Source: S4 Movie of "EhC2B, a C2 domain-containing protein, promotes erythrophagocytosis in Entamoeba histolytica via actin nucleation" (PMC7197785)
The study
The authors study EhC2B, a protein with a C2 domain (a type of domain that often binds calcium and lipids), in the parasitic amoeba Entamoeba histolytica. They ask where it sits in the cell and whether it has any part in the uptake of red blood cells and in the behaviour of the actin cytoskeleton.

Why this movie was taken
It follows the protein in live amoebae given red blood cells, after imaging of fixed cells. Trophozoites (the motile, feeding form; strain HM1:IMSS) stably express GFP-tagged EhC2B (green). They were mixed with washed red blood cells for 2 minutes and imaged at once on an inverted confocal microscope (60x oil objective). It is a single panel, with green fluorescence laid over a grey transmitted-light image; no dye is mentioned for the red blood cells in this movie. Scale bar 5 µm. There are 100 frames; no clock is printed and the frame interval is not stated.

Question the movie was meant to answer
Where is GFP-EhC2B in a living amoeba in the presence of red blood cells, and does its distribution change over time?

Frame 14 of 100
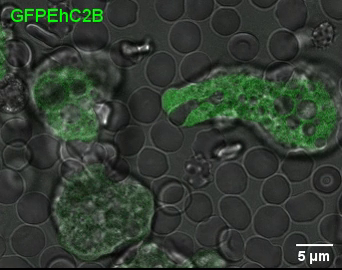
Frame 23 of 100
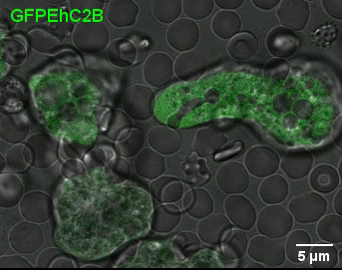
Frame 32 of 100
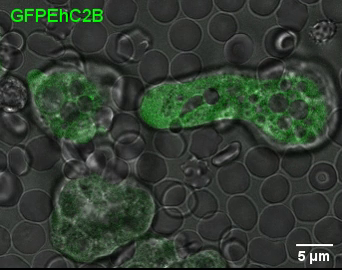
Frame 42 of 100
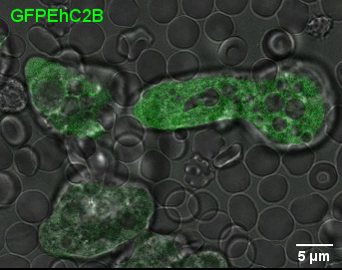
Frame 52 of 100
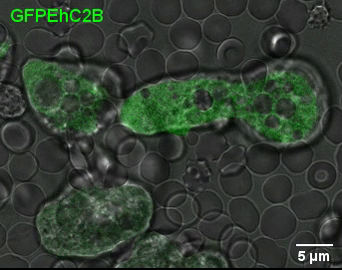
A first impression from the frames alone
One stretched red cell is constricted in two places, its enclosed part empties into the round phagosome, and a small outer piece is left outside. Seen: the prey narrows in the slot, the inner compartment rounds up, the mouth pinches, and a dark piece remains outside. The enclosed elongated compartment then shrinks while the round one grows. Earlier notes measured a nearly constant combined section of about 8.5 µm² up to frame 47, and the elongated body is gone by about frame 51. Inference: the two compartments stayed connected and contents were squeezed inward after the mouth closed. Uptake would then have two steps, cutting at the mouth followed by cortical squeezing of the trapped part. Two phagosomes that fuse and then round up would look similar in one plane. Notably, GFP-EhC2B shows no ring at either constriction.

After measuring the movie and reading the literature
Amoeba cuts a red cell, leaving a piece
In one filmed uptake, an amoeba closes on a red blood cell before all of it is inside and leaves a small round piece outside, while the long trapped part disappears as the round compartment behind it grows.

Entamoeba histolytica swallows some cells whole and bites pieces from others. The source paper treats this movie as red-cell uptake and uses it only to place GFP-EhC2B at cup tips. In one elongated amoeba something closer to a bite happens. It is one event; the only comparable uptake opened, in S6 Movie, leaves no remnant. The deciding tests, a z-stack with membrane and haemoglobin labels, cannot be run here.

At frame 1 a red cell sits in the cup, its protruding lobe already smaller than a free red cell (2.9 against 4.3 µm by the printed bar). Behind it lies a lemon-shaped compartment pointing at the cup base. The lobe shrinks to 1.8 µm by frame 24, about when the GFP arms meet across it. It then moves out of the mouth, keeps its size to frame 47, and stays visible as a smooth sphere beside the amoeba until about frame 58. Because it was followed without a break, it is unlikely to be a passing cell. This is the strongest part of the finding.

Inside, the elongated compartment falls from 3.7 to 0.6 µm² between frames 25 and 50 while the round one rises from 2.9 to 5.1, with a sum of 6.6 ± 0.3 µm². Three thresholds show the same exchange. In S6 a single long compartment also thins at its tail and rounds at its head within about 14 s, judged by eye.

Several results count against a simple one-lumen story. Frame-by-frame changes do not mirror each other (r = +0.25), the area sum falls at the end, and estimated volume rises about 30%. GFP across the inner neck is only slightly below plain cytoplasm at frames 14-25; it falls clearly later, but a merely apposed vacuole gives similar values. Late fusion of two phagosomes therefore remains open, and so, less likely, does movement out of the plane.

What is seen is a cut-off piece and a compartment that empties as its neighbour grows. Cause is untested: nothing shows squeezing by the cortex, and a connected sac rounding up under tension would look the same. GFP-EhC2B forms no ring at the inner neck; at the mouth it is raised 1.3-1.4-fold within a bright front. Its absence from new phagosomes is already in the paper.

The nearest work opened is trogocytosis of CHO and Caco-2 cells through narrow tunnels; Dictyostelium severs budded yeast at the neck. Fig 3, Fig 4, S6 Fig and S7 Fig do not show the severed red cell. What is left as new is a single filmed example on a red cell. The scale bar also needs checking, since human red cells should not measure 4.3 µm.

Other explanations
1. Two separate phagosomes (an earlier bite, then the new one) that touch and fuse at about f26-35. For: neck GFP is high until about f25 and then falls; areas flat at f36-39. Against: alignment and tapering from frame 1; round body already grows 2.0 to 2.9 µm² at f16-25. About 35-40%; not excluded.
2. Tail slides out of focus. For: a faint neighbouring vacuole enters the plane over the same frames; the area sum falls at the end; apposed vacuoles lose a visible septum (neighbour path 0.20-0.27 at f55-60) yet look two-lobed later. Against: the round body grows in step; transmitted light shows the tail outline shortening toward it. About 15-20%.
3. Remnant is an unrelated RBC or debris. Against: tracked without a break from the mouth lobe. About 8%.
4. Prey already budded or fragmented before frame 1, so that the amoeba only detached a pre-existing piece. Against: the lobe shrinks through frames 1-24. About 10%.
5. Passive rounding up of one connected phagosome without squeezing: fully compatible with the second step, and the S6 event looks like this.

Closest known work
Nearest: PMC5524646 (opened, passages): E. histolytica trogocytosis of CHO and Caco-2 cells through long narrow tunnels ending in trogosomes. Same geometry; differs in prey (erythrophagocytosis is assayed as a separate uptake). Left as new here: the prey is a red cell, a round remnant is seen outside, and the enclosed tail empties after the mouth closes.
PMC8616307 (opened, passages): review; tunnel joins the partly ingested target to a not yet enclosed trogosome; pinch-off machinery unresolved; halfway uptake of erythrocytes noted for soil amoebae.
PMC3022777 (opened, passages): Dictyostelium severs budded yeast at the neck and eats one part; cites macrophages squeezing an RBC into a string. Same act of cutting; differs in organism, prey and an actin-rich neck.
PMC3531509 (opened, passages): EhCaBP3 and myosin IB at closure and scission of RBC cups; no severed RBC in passages read.
PMC7409237 (opened, passages): trogocytic tunnel and neck markers; no severing of an intact RBC in passages read.
PMC4066688 (opened, word search only): E. histolytica/E. dispar erythrophagocytosis; no match for suction, elongation, fragments or trogocytosis.
PMC8585483 (not opened, search listing only): macrophage actin teeth and myosin constrict targets.

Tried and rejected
Frame-to-frame anticorrelation as proof of direct transfer: not found (r = +0.25). Neck GFP as proof of continuity: not decisive because an apposed vacuole gives similar values. GFP rim in S6: the bright rim is in the grey transmitted-light channel, not GFP. Segmentation of the S6 event: too unreliable for areas. Remnant fits after f47: wrong object, discarded. Two of four free-RBC fits in S4 and the scattered S6 fits (3.2-6.6 µm) were not used. A search for suction-type uptake gave nothing usable.

